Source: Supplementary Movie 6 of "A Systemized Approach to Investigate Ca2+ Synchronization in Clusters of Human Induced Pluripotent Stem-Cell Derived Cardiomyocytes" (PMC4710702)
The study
The authors differentiate human induced pluripotent stem cells (from adult skin fibroblasts) into cardiomyocytes in embryoid bodies (EBs). They compare maturation inside EBs with culture on a plate after EBs are taken apart, mainly using calcium imaging.

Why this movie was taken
It is part of the basic description of cells after plating. EBs at week 0 of the maturation scheme (day 8 of differentiation) were gently dissociated with trypsin and cell dissociation buffer, a protocol meant to retain small clusters, and seeded on gelatin-coated glass in RPMI-based medium. A companion movie shows cells from 3-week EBs. Single-panel brightfield, 10x objective, in-incubator microscope; no fluorescent marker. One frame every 20 min for about 48 h; clock in minutes at top left. Field about 0.63-0.65 mm2; no scale bar.

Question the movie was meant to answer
How do cells and clusters from a 0-week EB behave during the first 48 h after seeding, in attachment, shape, position and number?

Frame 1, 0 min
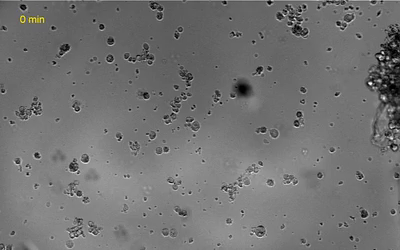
These are cells from human iPSC embryoid bodies at day 8 of differentiation, an age when such cultures usually mix cardiac progenitors and early cardiomyocytes with non-cardiac cells; without a marker, brightfield cannot tell them apart. Inside the body, cadherin junctions and matrix held them together. Trypsin cuts many of these surface proteins, and gentle handling leaves some contacts intact. To settle, cells must restore integrins, bind gelatin and any matrix proteins adsorbed to it, and build focal adhesions so that actin can push out lamellipodia. Cadherins meanwhile can rejoin neighbours, a prerequisite for the coupling that later synchronizes calcium. The movie asks how far attachment, migration, regrouping, division and death each shape the culture over 48 h.

At time zero the cells are still in their dissociated state: nearly all are round and refractile, with no spread edges or protrusions, as expected when cortical tension is unopposed by adhesion. Single cells lie among doublets, short chains and grape-like groups, so dissociation was indeed partial. A dense, multilayered mass at one side is probably an undigested embryoid body fragment, with a thinner translucent flank. The many particles smaller than cells are probably debris and fragments of dying cells, and blurred objects are likely still above the glass.

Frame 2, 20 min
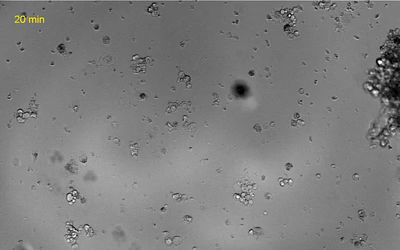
A few cells have probably begun to attach and spread. The clearest is a cell that was a compact sphere at time zero and is now a broad, pale disc around a rounder centre. Such radial spreading is known in other cells when newly engaged integrins let actin push the edge out on all sides, before any front or rear is chosen. Without a label, swelling of a damaged cell remains possible. Most cells are still round, without clear protrusions; many look fainter, but a focus shift probably contributes, so this alone does not show flattening.

Some groups have rearranged. A loose chain near the spreading cell is now a tighter cluster, which could reflect renewed cadherin contacts or simply cells drifting together while weakly held. The large fragment stays multilayered, but its smooth translucent flank has become shorter and irregular, perhaps through retraction or settling. Several single cells cannot be matched between frames, suggesting that many are not yet firmly anchored.

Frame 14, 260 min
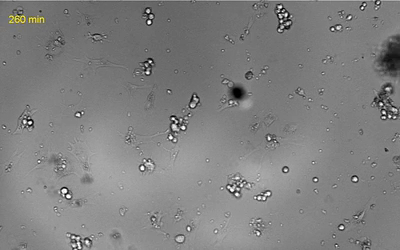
Attachment has now moved on to polarised spreading, but only in some cells. A few begin early: one upper-left cell that was a compact sphere at 20 min is a thin-rimmed disc about 40 µm wide by 40 min. The pale cell described before stays in place and appears to draw out into a long spindle, which argues against swelling. By 260 min many cells are thin and angular, with long tapered processes. Actin protrusion, anchored by new integrin adhesions, probably drives this while myosin contraction shapes front and rear. Other singles stay round at nearly the same spots, so the population is mixed. In heart cell isolations, fibroblasts attach and spread faster than cardiomyocytes; the early spreaders may be non-cardiac, but nothing here identifies them.

Groups tightened within the first hour, consistent with renewed cadherin contacts. Some then shed cells or spread at their base: the leftmost chain becomes rounded cells above a pointed, flattened one. One spread cell reaches a process to the central cluster, as a neighbouring doublet draws close. The large fragment pulled in its flank and now appears split, a grape-like group lying in focus beside a blurred mass probably rounding up above the glass.

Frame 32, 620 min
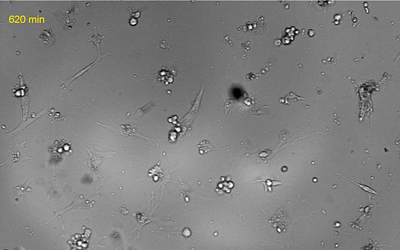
The culture is shifting from first attachment to traction and migration, and clusters now join in. The in-focus group from the large fragment first compacts into a ball. From about 440 min it moves into the field, lengthens, and by 620 min is flatter, with a tapered tail and a side arm. Integrin traction by its edge cells probably overcomes the cohesion that kept it round. Its blurred neighbour leaves the field by 380 min, so the rounding I suggested earlier may simply have been drift of an unattached mass.

Single cells keep remodelling. One near the lower edge extends star-like processes, then withdraws many; upper-left spindles reorient and end up touching tip to tip. The doublet reaches the central cluster and a long, flat cell emerges there, while the earlier bridging process lets go, so contacts are still provisional.

Other clusters tighten but stay refractile, and several singles remain round in place, whether slow to adhere, non-viable or a different cell type. I see no clear division.

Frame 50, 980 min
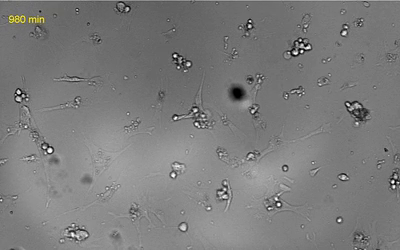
Cohesion and traction are now trading places within the same groups. The large fragment, which I read at 620 min as traction overcoming cohesion, compacts again by 680 min, so that spreading was temporary. From about 720 min a flat cell reaches out of its upper edge, and by 980 min the extension is gone and two flat cells lie nearby. They may have been shed, but I cannot trace them with certainty. Myosin contraction and cadherin adhesion probably pull the core tight whenever edge adhesions release.

Elsewhere, migration brings cells into contact. At lower right, a granular group puts out many thin processes by about 740 min, and a second group joins it by about 820 min. A granular cell joins the long process near the bright round cell. The left doublet is carried along with a granular cell that grows a tail and lines up with the leftmost flat cell. Whether these contacts carry gap junctions cannot be seen. The upper-left tip-to-tip contact is not maintained. One spindle at right, nearly 80 µm long at 780 min, shortens from about 840 min to a plump oval under 40 µm by 980 min, which could be retraction or pre-mitotic rounding; no division follows yet.

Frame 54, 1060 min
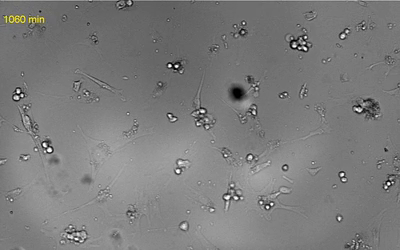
One attached cell has now divided. The spindle at right, shortening since about 840 min, becomes a smooth sphere about 30 µm across by 1020 to 1040 min and is two similar-sized round bodies at 1060 min. Pre-mitotic rounding explains this better than simple retraction: cortical tension rises as adhesions are dismantled, then an actomyosin ring cleaves the cell. The study's Supplementary Movie 8 follows this same cell and presents it as a division. The pair's lineage is unknown.

Contacts are still being made and broken. The arm of the central cluster thins, then snaps after 1040 min, leaving a small rounded body outside while the core stays compact. A flat cell right of centre stretches, shortens again and by 1060 min touches the tip of the long process, showing that single cells can migrate to a partner within about an hour. The large fragment keeps turning and becomes looser and more granular, probably because its anchorage is weak; loosening and cell damage look alike here.

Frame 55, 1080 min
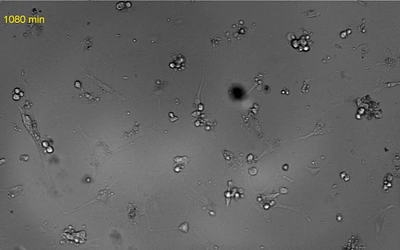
Two attached cells have rounded up within this single interval. The short flat cell just below the bright round cell, right of centre, is now a smooth disc-like body, and the small angular cell beside the upper-left spindle has become a compact, refractile body. Myosin contraction with release of integrin adhesions would do this. Mitotic entry is possible, but only a later split would distinguish it from retraction or injury. The field is dimmer in this frame, so fainter outlines alone do not show that a cell has thinned.

The two daughters have turned slightly and remain pressed together, still round; respreading has not begun.

Adhesion also holds or advances elsewhere. The flat cell that reached the tip of the long process now lies along it, so the contact has grown from a touch to an overlap. The small bright cell near the lower edge keeps its three-cornered shape, with a thin process still attached.

The core of the central cluster, compact a frame ago, now opens into a looser string, its top cell displaced toward the elongated cell above it. Traction there may be outpulling cell-cell adhesion.

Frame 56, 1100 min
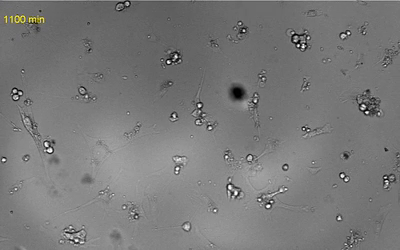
Attached cells are both retracting and spreading within a single interval, so adhesion is turning over quickly. The upper-left spindle is no longer recognisable, leaving only a small granular patch. Its rounded neighbour stays compact and touches the granular bodies beside it. Contraction after adhesion release would explain the patch, although detachment is possible.

The long process right of centre has parted near its middle. Its outer half, together with the flat cell that had come to lie along it, is now one short, thick strip with two small round bodies beside it, while the inner half still runs to the granular cell near the bright round cell. A process under tension probably gave way at its thinnest point, so the new contact may have outlasted the old link; how the two cells share the strip cannot be seen without a membrane marker.

Conversely, the smooth disc below the bright round cell has become a faint, granular patch. If this is the same cell, it rounded and respread without splitting, which argues against the mitotic entry I considered. The daughters remain round. The central cluster remains an open string, while the group below and to its right pulls tight, probably through myosin contraction across cell contacts.

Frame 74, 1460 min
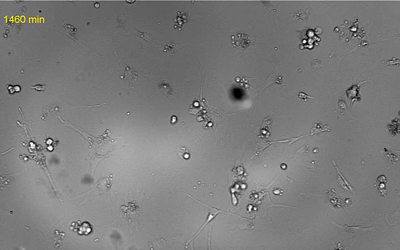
Both daughters of the division have now respread, while traction has probably pulled the large fragment apart. One daughter flattens by about 1180 min and the other after 1260 min; by 1300 min they lie side by side as two spread cells. That is two to four hours after cleavage, so both are viable.

In the fragment, a broad flat sheet spreads from the inner side by 1160 min, a cleft divides the mass by 1180 min, and from 1300 min two compact groups are well separated. The remaining group shrinks into a small star with new processes, so its edge cells still grip the substrate.

Rounding proves reversible. The upper-left spindle that had shrunk to a patch is extended again by 1120 min, and its rounded neighbour respreads from 1140 min. The bright cell near the lower edge gains arms by 1300 min and is large and multipolar by 1460 min.

The flat cell right of centre elongates, becomes star-shaped by 1400 min and again meets the long process at 1460 min; coupling remains unproven. On the leftmost long cell, a rounded body travels about 50 µm along its length by 1360 min, and others then crowd around its middle while the cell keeps its straight axis. The lower-left cluster compacts into refractile spheres.

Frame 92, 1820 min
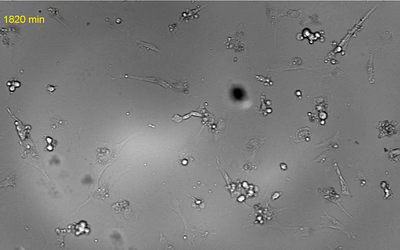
The culture remains in flux at about 30 hours, with some cells joining aligned, spread groups while others lose their grip. Left of centre, two attached cells converge by about 1580 min and line up into one long, tapered body; without a membrane marker, its internal boundary is unclear. The leftmost group also stretches into a strand, with rounded cells still lined up along the long cell. An upper-right group forms a thick, extended strand. Renewed adhesions, with tension aligning neighbours, could explain all three. The two daughters stay pressed side by side as one wedge and by 1820 min have narrowed into a single long outline. The central cluster's new arm ends where a round doublet had lain, so a late attacher may have been incorporated.

Conversely, the long process detaches from its partners and, after 1660 min, contracts into a granular disc, probably as myosin tension outlasts anchorage. The large multipolar cell near the lower edge collapses between 1800 and 1820 min, within one interval, leaving small blobs, so injury is as likely as release. The large fragment's star loses its processes and carries bright spheres, through retraction or blebbing; its other half moves back into view, extends an arm by 1540 min and is compact again by 1700 min. A few isolated cells have stayed round and stationary, possibly non-viable.

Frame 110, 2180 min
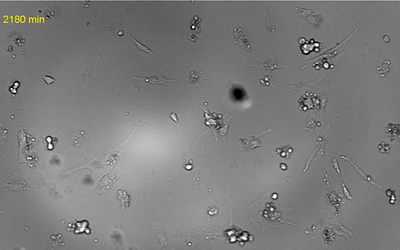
The two daughters are now drawing apart end to end. Their shared outline narrows at the waist from about 2000 min, and by 2180 min two tapered bodies, about 70 µm from centre to centre, are joined by a thin thread. Each cell probably pulls on its own end; in dividing fibroblasts, daughters are known to exert traction as they migrate apart and respread [PMC9730121]. The thread could be a cytokinetic bridge never cut or a contact drawn out later; nothing here tells them apart.

Whole groups are migrating too. The bright group right of bottom centre gathers into a compact ball by 1880 min, then moves to the lower edge by 2180 min, roughly 150 µm, with a thin process trailing behind. Integrin traction by basal cells probably pulls it while cadherin contacts hold it together, so here cohesion and movement coexist.

Other contacts proved weaker. The central cluster loses its new arm by 1880 min, leaving an angular cell behind, so that incorporation was at best temporary. The long body left of centre separates after 2000 min into a spindle and a granular disc, showing that its two cells had aligned without fusing. The leftmost strand shortens and widens, and the group below the upper-right strand broadens into several angular cells. The stationary round doublet at left is unchanged, and I see no new division.

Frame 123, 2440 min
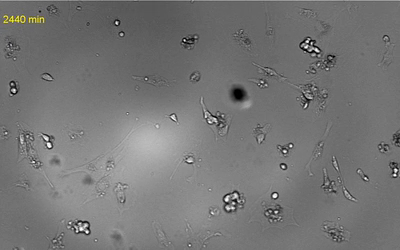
Cells are still gaining and losing grip after 40 hours. The bright migrating group reverses soon after 2180 min and by 2440 min has moved about 90 µm back into the field as a compact ball. It travels toward the thin process I called trailing and comes to lie near that process's far end, so the process may have anchored the return; flat cells near the lower edge may have been shed.

In the round doublet beside the leftmost strand, one cell becomes teardrop-shaped and puts out a thin, pointed process from about 2300 min, so prolonged rounding there did not mean death, although it remains refractile. The group to the right of the migrating ball widens its basal sheet, and a cell beside the dark blurred object reaches a process to the group at its right. The two daughters keep their thin link while their bodies lie slightly farther apart.

Tension also outlasts anchorage. The upper-right strand, intact at 2400 min, is a granular clump one frame later, as if its outer anchor had let go. A spindle at right shortens abruptly between 2260 and 2280 min and is a short rod by 2340 min. The upper-left spindle rounds up between 2360 and 2380 min beside a smaller round body already there; mitotic entry is possible, but no split is visible.

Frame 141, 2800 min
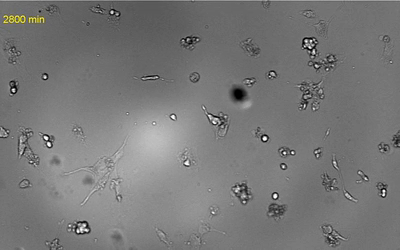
Near the end of 48 h, loss of adhesion outpaces spreading and movement slows: the share of the field that changes between frames falls to about a third, then a fifth, of its first-day level. The cell strand reaching the group right of the dark blurred object gathers into a rounder cell at its far end by 2500 min, flattens briefly, stays linked until about 2640 min, and by 2680 min has separated as a small rounded body, so that contact did not last. The group right of the migrating ball loses its widened basal sheet. A spindle at right contracts between 2520 and 2580 min into a compact granular body, leaving the end of its process behind as an isolated sliver. An angular cell right of centre becomes a bright sphere beside granular remnants. Myosin contraction after adhesion release could explain these, but granularity suggests some cells are injured or dying.

Traction persists elsewhere. Left of centre, long, flat cells draw together into a many-armed group, and the two daughters remain tethered by their thread. One upper spindle shrinks to a granular patch by 2560 min, then re-forms as a short, refractile rod. The migrating ball shifts only slightly, becoming granular.

The rounded former spindle at upper left does not divide: a smaller round body, separate from the start, simply moves up against it by about 2680 min. A small cell at left also rounds by 2560 min and stays single. No new division is seen, and most cells remain in separate groups.

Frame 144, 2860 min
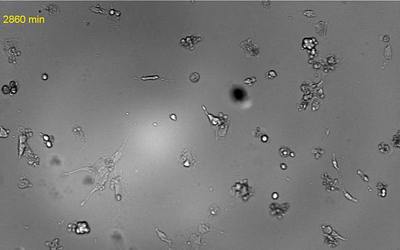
The culture ends its second day nearly still. The share of the field that changes between frames is now about one fifth of that on the first day, although cell contrast is undiminished, so the cells have stopped rearranging rather than faded. The many-armed group left of centre holds its shape, so its adhesions and internal tension are probably near balance, and the two daughters remain joined by their thin thread. Settled adhesions, exhaustion and loss of viability would all look quiet here.

A third round cell appears beside the stationary doublet at far left between 2820 and 2840 min and stays there. The original two cells keep their size, so this is more likely a loose cell drifting in and lodging than a division. Some suspended cells thus probably remain mobile at 48 h, and cell counts can rise without proliferation. A pair of small beads, loose among the cells at right, likewise drifts past the short rod-shaped cell, which keeps its shape.

Small changes continue. The group below the upper-right cluster withdraws its pointed edges. A compact cell at lower left becomes ragged and granular by 2840 min, through renewed spreading or injury. The pale cell at the far right draws clear of its round neighbour and tapers, suggesting continued traction.

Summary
Cells released from the embryoid body must rebuild adhesions to the glass while keeping or remaking contacts with neighbours. Integrin-anchored protrusion, myosin tension and cadherin cohesion probably compete to set their shape, though none was labelled. At 0 min nearly all cells are round, singly or in clusters. A few flatten by 40 min, and by 260 min many are angular with tapered processes. From about 440 min clusters move, elongate and compact again; the large fragment splits between 1160 and 1300 min. One spindle rounds up and divides at 1060 min; both daughters respread by 1300 min, then draw apart after 2000 min, still joined by a thin thread at 2860 min. Contacts form and break repeatedly, and one compact ball travels about 150 µm by 2180 min, then moves back. After about 2440 min loss of spreading outpaces gain, and the whole culture slows: between-frame change falls to about one fifth of its first-day level. It ends as separate groups, spread cells and persistently round cells.

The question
The movie answers partly. Attachment and shape are clear: round cells at 0 min contrast with spread and polarised cells at 260 and 620 min, although some stay round and spreading is often reversible (1100 and 1120 min). Position is also clear: single cells and whole clusters migrate, regroup and separate, as the fragment (620 to 1300 min) and the migrating ball (1880 to 2440 min) show, until movement fades late. Number is answered in one respect: proliferation contributes almost nothing. I find a single division, and the caption of Supplementary Movie 8, which follows this same cell, calls it the only one recorded in the study. Total number is not settled. Isolated round cells become fewer between 0 and 620 min, but aggregation, detachment and drift all contribute, and cells also drift in (2840 min). No marker gives identity, viability or coupling, and one field cannot represent the culture.

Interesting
First, the culture quiets and loses spread edges after 40 hours, with several groups turning compact or granular (2180 versus 2860 min). The companion movie of 3-week cells also quiets, so this is not special to young cells. Cells may settle, gelatin may anchor them weakly, or they may be injured, perhaps by imaging. I am sure of the slowing here, unsure of its cause. Test laminin or fibronectin coating, a ROCK inhibitor, viability dyes and unimaged controls.

Second, the migrating ball reverses toward its own thin process and ends near that process's far end. It could act as a tether for the return. The reversal is clear; the mechanism is a guess. Laser cutting of the process, traction force microscopy and actin labelling would test it.

Third, spreading times differ widely: some cells flatten within an hour, yet one cell of a round doublet put out a pointed process only from about 2300 min. This could reflect lineage, or uneven recovery of surface proteins after trypsin. The timing difference is fairly certain; its cause is open. Track cells carrying a cardiac reporter, then stain for troponin T and fibroblast markers, and compare enzyme-free dissociation.

